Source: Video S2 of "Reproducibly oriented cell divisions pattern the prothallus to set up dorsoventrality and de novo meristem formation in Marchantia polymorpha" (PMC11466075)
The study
The haploid plant grows from a free-living single-celled spore. The authors follow living sporelings by confocal time-lapse imaging to learn how cells divide between spore germination and formation of the first meristem.

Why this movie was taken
It is part of the basic description of early growth in sporelings that are otherwise wild type, with no treatment. They carry two red fluorescent markers, proMpROP:mScarlet-NLS (nuclei) and proMpUBE2:mScarlet-AtLTI6 (plasma membrane, showing cell outlines). Both appear here in one greyscale channel, in a single panel. The authors used loss of the nuclear signal to tell which cells were about to divide. Sporelings grew on cellophane over agar under white light, with z-stacks taken during short dark breaks; whether each frame is a projection or one plane is not stated. The related figure legend gives sporelings between days 4 and 5, imaged for 24 h at 30 min per frame; this file has 28 frames and no clock, so its exact time span is uncertain. Scale bar 20 µm.

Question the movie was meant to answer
Which cells of the young sporeling divide, when, and how are the new walls oriented?

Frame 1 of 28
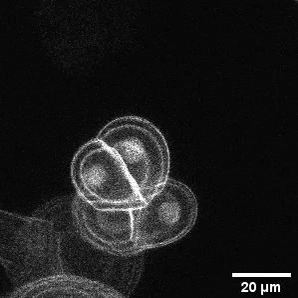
This is a young haploid liverwort plant, a small cluster of cells descended from one spore, still building its body before a meristem exists. Each cell grows by turgor-driven expansion inside its wall. Because walls cement plant cells in place, the orientation of each division largely fixes who neighbours whom. In land plants generally, a nucleus breaks down its envelope at mitosis, and a phragmoplast then builds a cell plate out to the mother wall. The NLS reporter should therefore disperse from the nucleus as a cell enters mitosis and re-collect in two daughters, while the LTI6 membrane marker should outline the new partition. The movie uses this pair of signals to ask which cells divide, when, and along which plane.

At the start, at least four brightly marked cells are visible, and three have a clear nuclear signal, which fits interphase. The fourth, in the lower tier, shows only a diffuse glow; its nucleus may lie out of focus or it may be near division, and one frame cannot decide. A partition separates the two upper cells obliquely, and another stands roughly perpendicular to the boundary beneath them, so earlier divisions have already changed plane. The bulging outer surfaces fit turgid cells. Each dome shows nested membrane outlines, as expected if several optical depths are combined in the image. Larger, much dimmer cells adjoin the lower tier; they could be this sporeling's own older cells rather than neighbours, so four is a count of the young, bright part only.

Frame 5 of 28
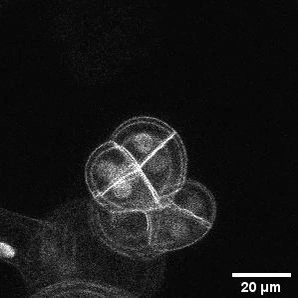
Three of the four visible cells complete a division almost together, taking the sporeling to at least seven cells. The NLS signal disperses from the nuclei of the larger upper cell and the lower outer cell, then re-collects in two daughters in each, as expected for envelope breakdown and re-formation. The smaller upper cell also ends with two nuclei, but its nuclear signal fades and returns before the split, so its mitotic timing is unclear.

LTI6 first marks faint partitions in the upper pair, then brighter ones, consistent with cell plates maturing; the lower cell's partition follows slightly later. At 30 min per frame, nuclear loss to new partition takes about an hour or less.

Both upper walls stand nearly perpendicular to the older oblique partition and meet it almost opposite each other, producing quadrants. The lower wall runs obliquely from the tier boundary to the outer surface. The fourth cell has not divided, which weakens my suggestion that it was near mitosis.

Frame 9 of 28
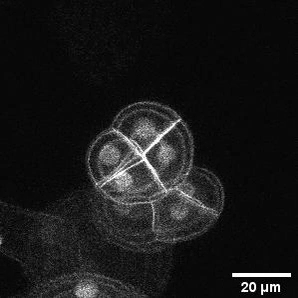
The sporeling has moved from division into interphase: no cell divides here, and the new daughters rebuild their nuclei and expand slightly. All four upper quadrants now hold a distinct NLS-marked nucleus. In the lower inner daughter, the marker goes from a diffuse haze to a compact round nucleus, as expected when a re-formed envelope resumes protein import. Some nuclei brighten and dim between frames without new partitions following, so a brief fade alone does not predict mitosis; shifts in focus could produce it.

The undivided lower cell now shows a faint nucleus near the tier boundary, favouring my earlier out-of-focus explanation for its diffuse glow.

The quadrant walls keep their junctions while the cluster widens by only a few percent, consistent with slow turgor-driven growth around fixed walls. The smaller upper pair's partition intermittently looks double, probably because the wall is tilted in depth rather than because another has formed.

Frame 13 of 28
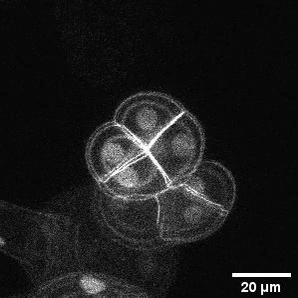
The sporeling remains in interphase and is now expanding: no new partition forms, yet it widens by about a tenth, faster than before. The outer surfaces bulge further, most clearly in the larger-pair daughter beside the lower tier, while the partition between the larger pair and the older oblique one lengthen by only 1–2%. Unequal growth like this fits turgor stretching the free outer walls more than the shared internal walls, where neighbours push from both sides. A focus shift could exaggerate it.

In that same daughter beside the lower tier, the nucleus moves from about 8 to 12 µm from the central junction, toward the middle of the enlarging cell, while its sister in the outermost upper cell keeps its distance. In plants generally, nuclei often re-centre after cytokinesis, using the cytoskeleton; vacuole growth could also displace it.

The smaller pair's partition still looks double, with one nucleus on either side and none between, supporting a tilted wall, or two separately resolved membranes, over an extra division.

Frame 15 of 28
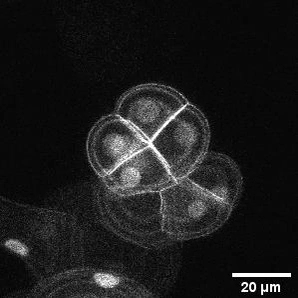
The sporeling is still in interphase: its seven visible cells gain no partition and the cluster widens only about 4%. The clearest activity is in the outer daughter of the lower pair, where the NLS-marked nucleus travels along the recent partition, from about 4 to 8 to 11 µm from its inner end, toward the outer surface. A steady path of this length suggests relocation within the cell, probably driven by actin or microtubules or by a shifting vacuole, though tilt of the sporeling could contribute. Its sister nucleus holds its place along the same partition, at about 8 µm, so a shift of the whole sporeling alone does not explain the movement.

In the smaller upper pair, the double partition now resolves to a single line, strengthening the tilted-wall explanation over an extra division. The nearby cell outline also flattens, so the imaged depth has probably changed. The outermost upper nucleus looks broader and dimmer, which could be nuclear enlargement, early loss before mitosis, or defocus; without full dispersal, it does not yet identify a dividing cell.

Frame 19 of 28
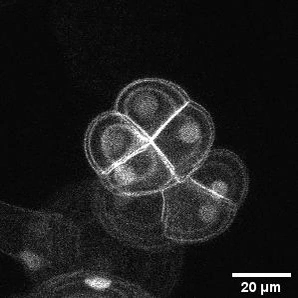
The sporeling keeps expanding in interphase: seven cells remain, no new partition appears, and the cluster widens about 5%. In the larger-pair daughter beside the lower tier, the NLS signal spreads into a faint haze for one frame, then returns as one compact nucleus with no new wall. True mitosis should leave two daughters, so the nucleus more likely left focus briefly. The outermost upper nucleus also stays single, so its earlier broadening did not lead to division.

Curved contours become clearer inside the upper cells, and in the lower-positioned smaller-pair daughter one of them frames a dark area beside the nucleus. Such nested outlines occur in several cells at once, and LTI6 marks the plasma membrane, so they are probably the same domed cells cut at another depth. A vacuole pushing the nucleus aside is possible, but neither marker reports one. In the other smaller-pair daughter, the NLS signal becomes broad and dim but does not disperse. Their shared partition looks double again, as a tilted wall would.

In the outer lower cell, nuclear travel has stalled beside the partition, about 11 µm from its inner end. Its sister nucleus meanwhile advances from about 8 to 11 µm, so the two now lie almost level across their shared wall.

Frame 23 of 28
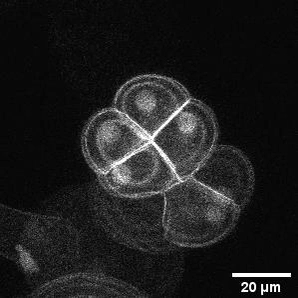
The sporeling stays in interphase and keeps expanding: seven visible cells, no new partition, and a cluster about 5% wider. The free outer walls of the upper cells move out about 3–5%, while the older oblique partition lengthens by a similar amount and the newer quadrant walls by 1–3%. These differences are too small to show where turgor-driven stretching is concentrated in this interval.

The outermost upper cell is another warning against reading NLS loss alone as mitosis. Its marker fades almost completely for one frame, then returns as a single compact nucleus, so the nucleus more likely left focus than divided. The adjacent smaller-pair daughter likewise sharpens from a broad haze to one nucleus, then broadens again.

The curved contours in both smaller-pair cells change together: small rings, then filled haze, then wider rings in successive frames. Two cells are unlikely to remodel in step like this, so the rings are better read as their domed plasma membranes cut at changing depth, with haze when the cut grazes the dome. The dark area beside the lower-positioned nucleus therefore gives little support for a vacuole.

In the larger-pair daughter beside the lower tier, the nucleus ends about 3 µm closer to the outer edge of the shared partition, probably through cytoskeletal or vacuolar repositioning.

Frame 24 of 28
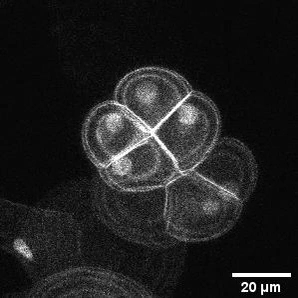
The sporeling remains in interphase: it still has seven visible cells, LTI6 marks no new partition, and the quadrant junctions hold. The roughly 1% widening is too small for one step to establish growth, though it fits the slow turgor-driven expansion seen earlier.

The clearest change is in the outer daughter of the smaller upper pair, where the NLS signal goes from a broad haze to one compact nucleus near the partition shared with the larger pair. With no sister nucleus or cell plate, this is better explained by the nucleus returning to focus, perhaps with a small shift inside the cell, than by recovery from mitosis. A darker area framed by a curved contour now lies beside this nucleus, as in its sister; this is probably the cell's dome seen at another depth, and no vacuole marker tests the alternative.

The other three upper nuclei keep their positions to within about 1–2 µm. One step cannot show whether they are anchored or merely between movements, but none fades or doubles as a dividing nucleus should.

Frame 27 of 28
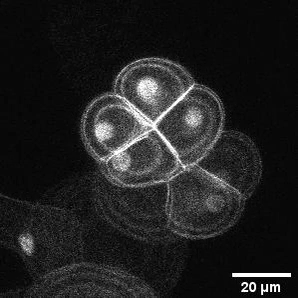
The sporeling is still in interphase: its seven visible cells gain no LTI6-marked partition, and the upper group widens about 4%, continuing its slow, probably turgor-driven expansion.

The main activity is nuclear movement. In the outer daughter of the smaller pair, the compact NLS-marked nucleus shifts about 7 µm away from the larger pair to the free outer wall, in uneven steps. In the larger-pair daughter beside the lower tier, the nucleus holds nearly still, then moves 3–4 µm in the last step, away from the shared partition toward mid-cell. The smaller-pair sister nucleus barely moves, so a shift of the whole sporeling alone would not explain this. The cytoskeleton probably moves them: in Marchantia spores, microtubules and actin give both direction and force to nuclear migration (PMC13754033). Vacuole reshaping could also do it. The dark area left behind in the smaller-pair cell is not evidence for a vacuole, because a similar contour rings its sister and probably marks the cell's dome at another depth.

In the outermost upper cell, the NLS haze sharpens into one bright nucleus, more likely returning to focus than leaving mitosis.

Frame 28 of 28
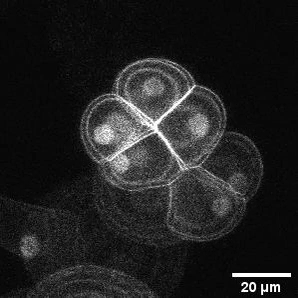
The sporeling ends the movie in interphase, with seven visible cells, no new LTI6-marked partition and the quadrant junctions intact. In the lower pair, both sister nuclei shift about 3–4 µm along their shared partition toward the outer surface, so the outer nucleus's stall was only a pause. The nucleus in the larger-pair daughter beside the lower tier shifts about 2 µm further from the quadrant junction, roughly the same way. Three nuclei moving alike in one step leaves two readings: cytoskeletal transport, or a slight tilt of the sporeling, which one step cannot separate.

The outermost upper nucleus dims but stays round and single, so this is probably defocus; as the last frame, it cannot exclude approaching mitosis. Haze fills the formerly dark areas of both smaller-pair cells in the same frame, as expected when the image grazes the tops of the domes; it does not show vacuoles filling or emptying.

Overall, three cells divided early and nearly together, then the sporeling grew without visible division, mainly by bulging its free walls.

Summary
Each haploid sporeling cell uses turgor to stretch its wall, then places a new wall that fixes its daughters as neighbours. Assuming 30 min per frame and frame 1 at 0 h, three of four brightly marked cells divided by frame 5 (about 2 h), making at least seven cells. NLS signal dispersed and returned as paired nuclei in two of these cells, and LTI6 marked the new partitions. By frame 9 (4 h) the daughters had compact nuclei.

From then until frame 28 (13.5 h) the seven cells gained no visible partition, while the cluster widened by about a third, from about 47 to 63 µm, although tilt and focus changes may contribute. Free outer walls bulged and the clefts between cells deepened; shared walls grew less. Nuclei shifted within cells, probably through cytoskeletal transport. Several single nuclei faded and returned without division, most likely through focus. The curved contours inside cells are probably domed membranes at other depths; they do not establish vacuoles.

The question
The movie answers this partly. Between frames 1 and 5 (0–2 h), both upper cells and the outer lower cell divided nearly together; the inner lower cell did not visibly divide. Frame 9 shows the result most clearly: both upper walls stand nearly perpendicular to the older oblique partition, forming quadrants, while the lower wall runs obliquely from near the tier boundary to the outer surface. The quadrants probably are the four-celled plate that the authors say later expands into a disc. Frames 19, 24 and 28 show no further partitions, so the quadrants passed at least 11 h without visible division. Walls tilted in depth, or divisions outside the imaged depth or in the dim adjoining cells, could be missed. NLS loss was useful only when two nuclei and a partition followed; alone, it did not predict division.

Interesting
First, the upper quadrants keep a nearly four-way junction from frame 9 to 28. Plant cells commonly avoid these, so simultaneous division may have prevented the second wall from avoiding the first. In another sporeling filmed in this study, two neighbouring cells again place walls opposite each other at nearly the same time. The geometry is fairly clear, the cause a guess. Marchantia cells form a preprophase band (PMC11112166), so three-dimensional imaging of these bands and the cell plates would test whether neighbours choose their sites together.

Second, from frame 9 to 28 the free outer walls of three quadrants move about 30–40% further from the central junction, while the older oblique partition lengthens by nearly a fifth and the two newer walls by about a tenth. Exposed walls therefore yield more than shared ones, and upper-cell growth may also be somewhat directional. I am fairly sure of the first and unsure of the second, because tilt could create it; tracking whole walls in three dimensions and imaging cellulose or microtubule alignment would help.

Third, both lower sister nuclei move about 10 µm along their partition toward its outer end, further than the wall's lengthening of about 3 µm explains. They move at different times and with pauses, yet end almost level. Shared cues may guide them, perhaps toward growing surfaces. I am moderately sure of movement, unsure of purpose. Microtubules and actin drive nuclear migration in Marchantia spores (PMC13754033), so inhibitors of each, with a vacuole marker, would test the mechanism here.

